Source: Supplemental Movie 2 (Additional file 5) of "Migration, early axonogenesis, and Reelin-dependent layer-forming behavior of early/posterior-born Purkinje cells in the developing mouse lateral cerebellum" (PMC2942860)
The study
The authors label small numbers of cells in the embryonic mouse lateral cerebellum by injecting adenovirus into the fourth ventricle, then use fixed sections and live slices to study the shape and behaviour of young Purkinje cells in normal and reeler (Reelin-deficient) embryos.

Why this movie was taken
It follows one sparsely labelled cell in a living slice from a normal embryo. Virus was given at E10.5 and the slice (200 to 250 µm thick, in collagen gel) was made at E13.5. The virus expresses Lyn-Venus, a membrane-targeted fluorescent protein, shown in greyscale. The cell is called Purkinje-like because it was not immunostained afterwards. Single widefield view, 10× objective: anterior left, posterior right; white dots mark the pial surface (top) and ventricular surface (bottom). The green arrow marks the soma, the magenta arrow the tip of a process. Printed timing: 5 min interval, for 5.1 h. No scale bar is visible.

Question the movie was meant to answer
What do the soma and the process of this cell each do over the recording, and in which direction, if any?

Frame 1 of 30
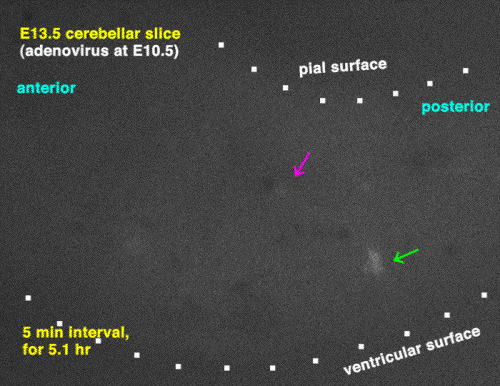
The labelled cell is probably a young Purkinje neuron, still in transit across the embryonic cerebellar wall. Purkinje cells arise from progenitors lining the fourth ventricle at about E10.5 to E12.5, then leave this germinal zone and move toward the pia, where they later assemble into a plate under the influence of Reelin. Virus placed in the ventricle at E10.5 reaches cells at the ventricular surface, so a cell carrying it three days later is likely to be from the early-born cohort. Lyn anchors Venus to the plasma membrane, so in principle it can reveal thin processes as well as the soma.

The soma now lies in the posterior part of the slice, a little over two-fifths of the way from ventricle to pia, as a faint patch somewhat elongated along the radial axis. The marked process tip is farther anterior and closer to the pia, and a very faint Lyn-Venus patch just beyond the marker, about three-quarters of the way to the pia, is a candidate for it. This suggests an obliquely directed cell, but the shaft joining the two ends can hardly be traced in this dim widefield view. The process could be a leading process that guides the soma, or an axon that extends independently of it. Following the two ends separately will test whether they advance together, part ways or stay put; one frame cannot show motion.

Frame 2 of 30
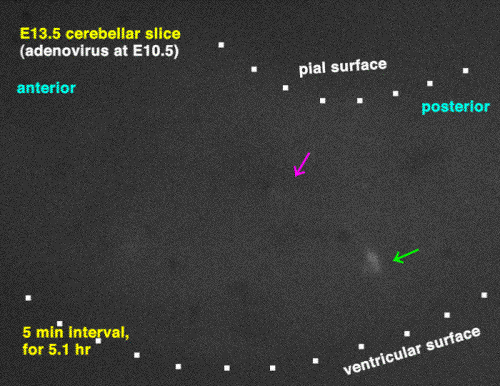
The cell has not measurably moved over this first step. Its soma stays a little over two-fifths of the way from ventricle to pia, and the very faint patch just beyond the tip marker is present again, which makes it more likely to be part of the process; its centre is too uncertain to call its small anterior offset growth. The pia-facing end of the soma may lean slightly more toward the anterior, in the direction of the marked tip, but the change is no larger than the noise in so faint a Lyn-Venus signal. The whole field also dims slightly, so small differences in the cell's brightness should not be read as biology.

A pause this short does not show that the soma is stationary. Migrating neurons in other brain regions often move in steps, extending the leading process and then shifting the cell body (PMC7490296), and an interval this short could fall entirely within such a rest. Whether the soma and tip move together or separately remains open.

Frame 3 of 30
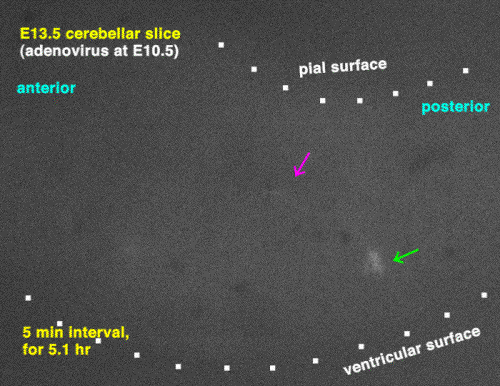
The soma is still holding its place in the wall, a little over two-fifths of the way from ventricle to pia. Its faint Lyn-Venus patch sits very slightly farther posterior than before, but nearby dark spots in the tissue shift by a similar amount in the same direction. This is probably the slice settling in its gel rather than the cell migrating, so the soma's progress is best judged against its neighbours.

The slight anterior lean suggested in the previous note has not developed into a clear extension, and is best treated as noise. The faint patch beyond the tip marker recurs in nearly the same place, so the process tip is probably real and, like its marker, at rest; neither growth nor retraction can be claimed. The background has brightened again, so the earlier dimming was not a lasting loss of label. So far the cell is compatible with either a resting phase between nuclear steps or a soma that has settled while its process keeps growing.

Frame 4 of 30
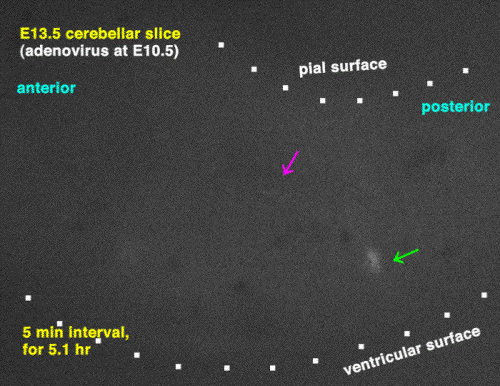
The cell's process has probably begun to extend anteriorly while its soma stays behind. The authors now mark the tip farther anterior, by about a twentieth of the wall's thickness, and the move runs mostly along the pia rather than toward it. The faint Lyn-Venus signal beyond the marker has moved the same way by a similar amount, about a twenty-fifth of the wall's thickness, and is now a thin streak rather than a patch. It is only just above the background, but it offers some support that does not depend on the annotation, and the surrounding tissue shifts far less.

The soma keeps its radial level and remains beside its unmoved marker; its tiny anterior shift is within the flicker seen earlier. Tip advance without soma advance would fit a growth cone adding membrane and microtubules to an axon. A leading process exploring before a nuclear step would look the same at this stage. If the tip continues anteriorly for hours with no soma following, the axon reading becomes stronger.

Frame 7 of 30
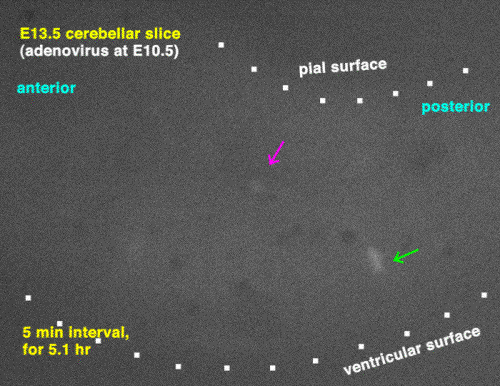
The process probably continues to grow anteriorly while the soma stays behind. The faint Lyn-Venus signal just beyond the marker has advanced by about a twenty-fifth of the wall's thickness and has gathered into a brighter, more compact patch, plausibly the growth cone. The authors' marker has advanced by more, roughly a fifteenth of the wall's thickness, nearly parallel to the local, sloping pia. The field is brighter and the focus may have changed, so the clearer patch does not by itself show that the growth cone enlarged.

The soma keeps its radial level and tilt; its slight posterior offset is no more than tissue drift. A very faint streak leaves its pia-facing end toward the anterior, probably the base of the process, but the middle stretch is not resolved, so continuity with the patch is still inferred. The tangential course does not by itself identify an axon: in another cell of this study, at E12.5, a leading process also runs parallel to the pia while its soma moves radially. What favours axon extension here is that the tip advances, probably by actin-driven protrusion and microtubule advance, with no somal movement so far. A later somal step remains possible.

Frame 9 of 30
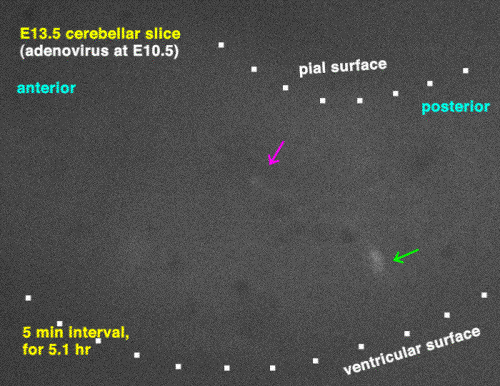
The cell's soma is still holding its place, and its process has made no clear anterior advance over this interval. The Lyn-Venus patch ahead of the marker is present again, slightly smaller, with a faint streak now trailing behind it toward the soma. This makes it more likely to be the end of the process, plausibly the growth cone and the shaft just behind it, than a noise fluctuation. It lies slightly closer to the pia, by about a fiftieth of the wall's thickness, while most dark spots in the tissue barely move and one just behind the tip shifts the opposite way, toward the ventricle. Tissue drift therefore does not easily explain the shift, but it is too small to call a turn. The authors' marker has not moved either.

Growth cones elsewhere often alternate advances with pauses in which they sample their surroundings, so a short pause would still fit an extending axon. The soma keeps its radial level, with only a tiny posterior offset, and shows no sign of being drawn toward the tip. Axon extension remains the favoured reading, but this interval adds little to it.

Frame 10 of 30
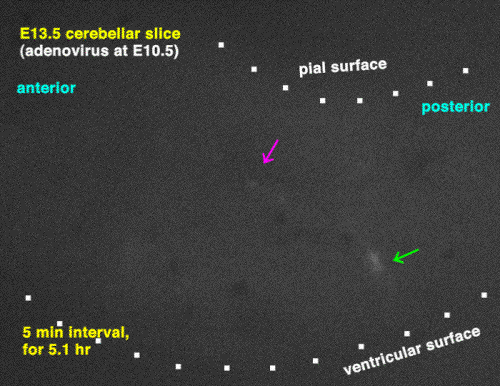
The process is still pausing, or advancing too slowly to measure, while the soma stays behind. The authors' marker moves anteriorly by about a fiftieth of the wall's thickness, but the faint Lyn-Venus patch ahead of it does not clearly follow. It shifts very slightly anteriorly and back toward the ventricle, and the dark spots across the tissue shift by about the same amount in the same direction, so relative to its surroundings the tip has kept its place. The shift gives no reason to think that the tip wavered or pulled back.

A second, very faint spot now lies behind the patch, roughly on the line to the soma. It may be a stretch of the shaft coming into view, or a swelling along it, which would support the idea that patch and soma belong to one cell, but it needs to recur. The soma keeps its radial level, its tiny anterior offset within earlier flicker. A process that has lengthened without pulling its soma still favours an axon, though a later nuclear step is not excluded.

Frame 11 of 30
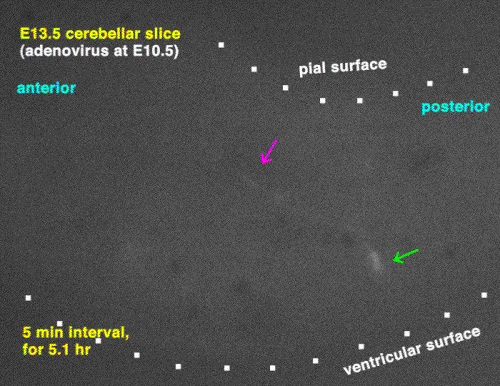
The process is creeping anteriorly at most, and the soma still does not follow. The authors' marker moves forward by well under a hundredth of the wall's thickness, too little to count as growth by itself. The faint Lyn-Venus patch ahead of it looks more like a short oblique streak, perhaps the growth cone and the shaft just behind it. Its leading end reaches perhaps a fiftieth of the wall's thickness farther, which is close to the limit of what can be measured.

The spot behind the patch recurs in nearly the same place, so it is more likely to be part of the process than noise. The very faint streak that leaves the soma's pia-facing end can now be followed anteriorly through the middle stretch to this spot and on toward the patch. Soma and tip are therefore probably one cell joined by a single process that bends anteriorly soon after leaving the soma. The field is brighter, so this is probably better visibility rather than new outgrowth. The soma looks clearer and longer but keeps its radial level, so there is still no sign of a nuclear step.

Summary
The cell is probably an early-born Purkinje neuron that has left the ventricular germinal zone. Its soma stays parked a little over two-fifths of the way from ventricle to pia while its process extends anteriorly. The notes reach frame 11, but this summary covers all 30 frames. Thirty frames at 5 min cover only 2.4 h, not the printed 5.1 h. The study's other two movies also have 30 frames each for 10.2 h and 14.9 h, so frames are probably sampled evenly, here about 10.5 min apart, which puts frame 11 at about 1.8 h.

From frame 1 to 30 the soma's net shift is about a hundredth of the wall's thickness, within drift and noise. The authors' tip marker advances by about three-tenths of the wall's thickness (an eighth by frame 11), and the faint Lyn-Venus patch just beyond it, plausibly the growth cone, advances by a similar amount (about a tenth by frame 11). The distance from soma to tip grows by about two-thirds. After frame 11 the soma's long axis also leans about 20 degrees farther toward the process. The likely mechanism is growth-cone protrusion with microtubule advance behind it, which lets an axon lengthen without moving the soma; none of this machinery is visible.

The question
The soma stays essentially stationary, with no measurable advance toward pia or ventricle, although it tilts anteriorly in the later frames (compare frames 1, 11, 19 and 30). The process extends anteriorly, roughly parallel to the sloping pia, with its tip staying about three-quarters of the way from ventricle to pia (patch in frames 1, 7, 16, 25 and 30). The result for the soma is clear. That for the tip is fairly clear, because patch and marker agree although the patch is faint, especially in frames 4, 12 and 18 to 21. The shaft can be followed very faintly from soma to tip around frames 9 to 11. A cell of the study's Movie 1 provides a contrast: its leading process also runs tangentially, but its soma travels along with the tip. It is therefore the parting of tip and soma, rather than the tangential course, that favours an axon. A somal step after 5.1 h is not excluded, and no axonal marker was used.

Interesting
1. The process may grow in bursts and pauses: its patch advances to about frame 7, barely moves to frame 13, then advances again to about frame 22 and more slowly to the end. The patch is brightest and most compact at the start of the pause, in frames 7 to 9. In cultured Aplysia neurons large growth cones advance more slowly (PMC4870373), so this could be a growth cone spreading to sample local cues. Confidence is low to moderate, because focus could also change the patch. Confocal imaging every minute with an actin or microtubule plus-end reporter would test it.

2. The process appears to arise from the soma's pia-facing end, where a very faint streak heads anteriorly and is followed through to the tip around frames 9 to 11; the soma later leans along it. If it is an axon, it could have formed from, or beside, a former leading process, and tension along it may be tilting the soma. Confidence is moderate for the origin and low for the cause. Two-photon imaging with a polarised axonal motor reporter such as kinesin-1, then staining for a Purkinje marker and Tau-1, would show the process's identity; cutting the process would test for tension.

3. The tip holds a similar relative depth beneath the sloping pia as it advances, which could mean that it follows a pial cue or existing tangential axons. Confidence is moderate for the course and low for the cause. Removing the pia, or imaging with a second label for neighbouring axons, would separate these.

